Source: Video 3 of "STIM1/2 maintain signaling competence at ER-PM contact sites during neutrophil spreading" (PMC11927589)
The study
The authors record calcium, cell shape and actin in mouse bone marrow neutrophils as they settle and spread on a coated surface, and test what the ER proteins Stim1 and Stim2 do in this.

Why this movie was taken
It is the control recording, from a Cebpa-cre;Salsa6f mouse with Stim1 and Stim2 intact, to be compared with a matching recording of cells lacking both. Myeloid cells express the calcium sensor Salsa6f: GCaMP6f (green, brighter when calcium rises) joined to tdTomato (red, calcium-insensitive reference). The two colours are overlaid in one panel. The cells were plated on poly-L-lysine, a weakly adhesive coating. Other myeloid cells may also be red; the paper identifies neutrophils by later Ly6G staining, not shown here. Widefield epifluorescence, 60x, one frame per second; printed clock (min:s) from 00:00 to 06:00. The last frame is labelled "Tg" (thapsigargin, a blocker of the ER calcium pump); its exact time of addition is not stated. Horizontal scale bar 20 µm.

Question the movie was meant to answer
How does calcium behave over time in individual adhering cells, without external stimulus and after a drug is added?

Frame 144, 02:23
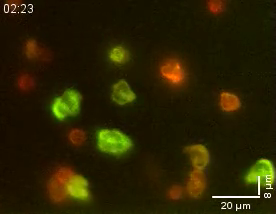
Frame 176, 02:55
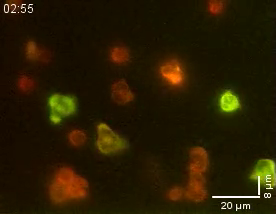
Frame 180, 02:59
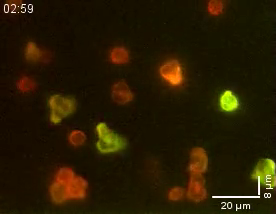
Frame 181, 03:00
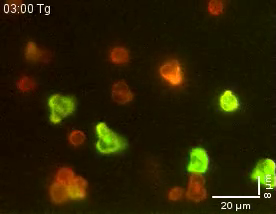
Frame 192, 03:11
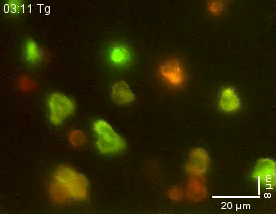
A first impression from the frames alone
The same end of one cell keeps a higher calcium signal than the body for about two minutes, before and after thapsigargin. Seen: at 02:23-02:24 the lower-left lobe is the brightest part of the cell. At 02:59 the body is nearly recovered, yet the knob keeps more GCaMP6f relative to tdTomato. From about 03:56 to 04:37 the rounded lower end is again much brighter in GCaMP6f than the body, and the contrast is gone once that end flattens (04:48). Free calcium should even out across a cell this small within seconds, so a lasting gradient needs a persistent local source, weak local extrusion or a diffusion barrier at the neck. Inference: local Stim-Orai entry, or few calcium pumps, in the protrusion. The late brightness could be mostly thickness. The 02:59 difference is a change of ratio, so thickness explains it less easily.

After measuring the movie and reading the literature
Bright cell tip looks thicker, not calcium-rich
One end of one mouse neutrophil glows brighter than the rest, but the calcium-insensitive red reference is brighter there too, and in none of 146 frames is the green-to-red ratio there more than 20% above the rest of the cell.

The tests that would decide the cause (raw channels, confocal or TIRF imaging, removing external calcium) cannot be run on this compressed overlay. What can be tested is whether the end has a higher green-to-red ratio, and that came out against the claim.

A neutrophil that holds calcium high in one protrusion for two minutes would need a local source or a barrier. In the authors' TIRF recordings calcium waves travel at about 30 µm/s. The first reader saw such an end in one cell.

The bright end is there: a lobe at 02:23, a knob around 02:59, a round end around 04:00-04:40. But the calcium-insensitive red partner shows the same shapes. Green in the knob is more than 1.2 times the body in 120 of 146 frames, and red is too in 116 of those. The knob's ratio is 0.98 of the body's at 140-149, 0.96 at 176-179 and 0.84 at 238-247. It exceeds the body by over 20% in 0 of 146 frames and by over 5% in 14, never for longer than 5 s. Twelve versions of the measurement agree. When the end flattens, red and green contrast fall together. Extra thickness would do this; thickness itself was not measured.

The reader's strongest point, 02:59, is partly right: the knob's ratio is 9% higher there and 14% one frame before. This is the bottom of a fast swing; one frame later it is 20% lower. Six grey levels of background move the 9% between 0 and 18%, and bright parts of other dim cells show a similar excess.

Against full uniformity: the knob runs 10-20% below the body at high calcium, in unclipped frames too, and slightly above it at several low points. A small damped response beyond a narrow neck remains possible. Green is clipped in the end at about 248-280, so the argument rests on 144-243, where 3 of 97 frames have clipped pixels. There, a 20% excess added to the knob would have been caught in 82 of 97 frames. A tip in Video 5, chosen at the ratio maximum, gives 1.2-2.7, so the overlay can show a ratio difference.

The paper plots whole-cell ratios, and its authors told a reviewer that gradients are difficult to image in these cells. The Salsa6f paper warns that movement can mimic calcium change in one colour and supplies the red partner as remedy. Applying it to this one cell removes the lasting gradient, so the proposed Stim-Orai or pump mechanism has no observation to explain.

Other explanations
1. Lasting local calcium source in the protrusion (Stim-Orai entry or weak extrusion), as proposed: about 3%. Needs G/R knob > body for tens of seconds; longest run above 1.05 is 5 s. The decisive tests (raw channels, confocal/TIRF, external calcium removal) cannot be run here.
2. Knob damped by a narrow neck (lower peaks, higher troughs): about 10% as a minor real effect. For: slope 0.91, 0.80 at frame 181, excess at 8 of 97 frames, mostly low points. Against: lag is zero at 1 s; other cells show the same weak trend of bright/dim ratio with level (1.06 to 0.96), as an offset or display effect would.
3. Truly LOWER calcium in the knob at 228-243: about 5%. Survives changes of background, disc, smoothing and assumed bleed (0.77-0.95); needs raw channels.
4. Clipping hides a gradient: rejected for 144-243 (3 of 97 frames touched), not excluded for about 248-280.

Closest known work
Nearest: PMC5747524 (opened in passages), the Salsa6f paper. It says single-colour signals in motile cells may be indistinguishable from movement, adds tdTomato for true ratio imaging, and shows brief local 'sparkles' (one or two frames) at front or back of T cells in G/R images. Same probe and right test; differs in cell type, and here the ratio shows no lasting gradient. Nothing new is left.
PMC3392659 (opened in passages): review of local calcium entry at integrin sites through Orai1, citing Clark and Petty 2008 on uropod microdomains in human neutrophils; makes the idea plausible, not evidence for this knob.
PMC11927589 (source, opened).
PMC5428229 (abstract only): STIM1/ORAI1 at ruffles, U2OS cells.
PMC5575107 (abstract only): neutrophil surface shape during spreading.

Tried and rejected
Automatic tracker locked on to the wrong cells (discarded). Bottom-strip ROI caught a mask bridge at about 193-220; replaced by a hand-followed disc. Centring on the green maximum, which favours the claim, did not rescue it. Green-to-red bleed as the source of the red knob: rejected (body slope 0.005). Frames after 305 (1.15) lie beside a bright green neighbour and are outside the claim. Video 5 tip: sensitivity control only; chosen at the ratio maximum, often at the ROI edge, sometimes dim or out of focus, cause not established. Video 4 bright/dim survey (small or mixed cells, weak green) gave a median 1.66 at low ratio and was not interpreted.

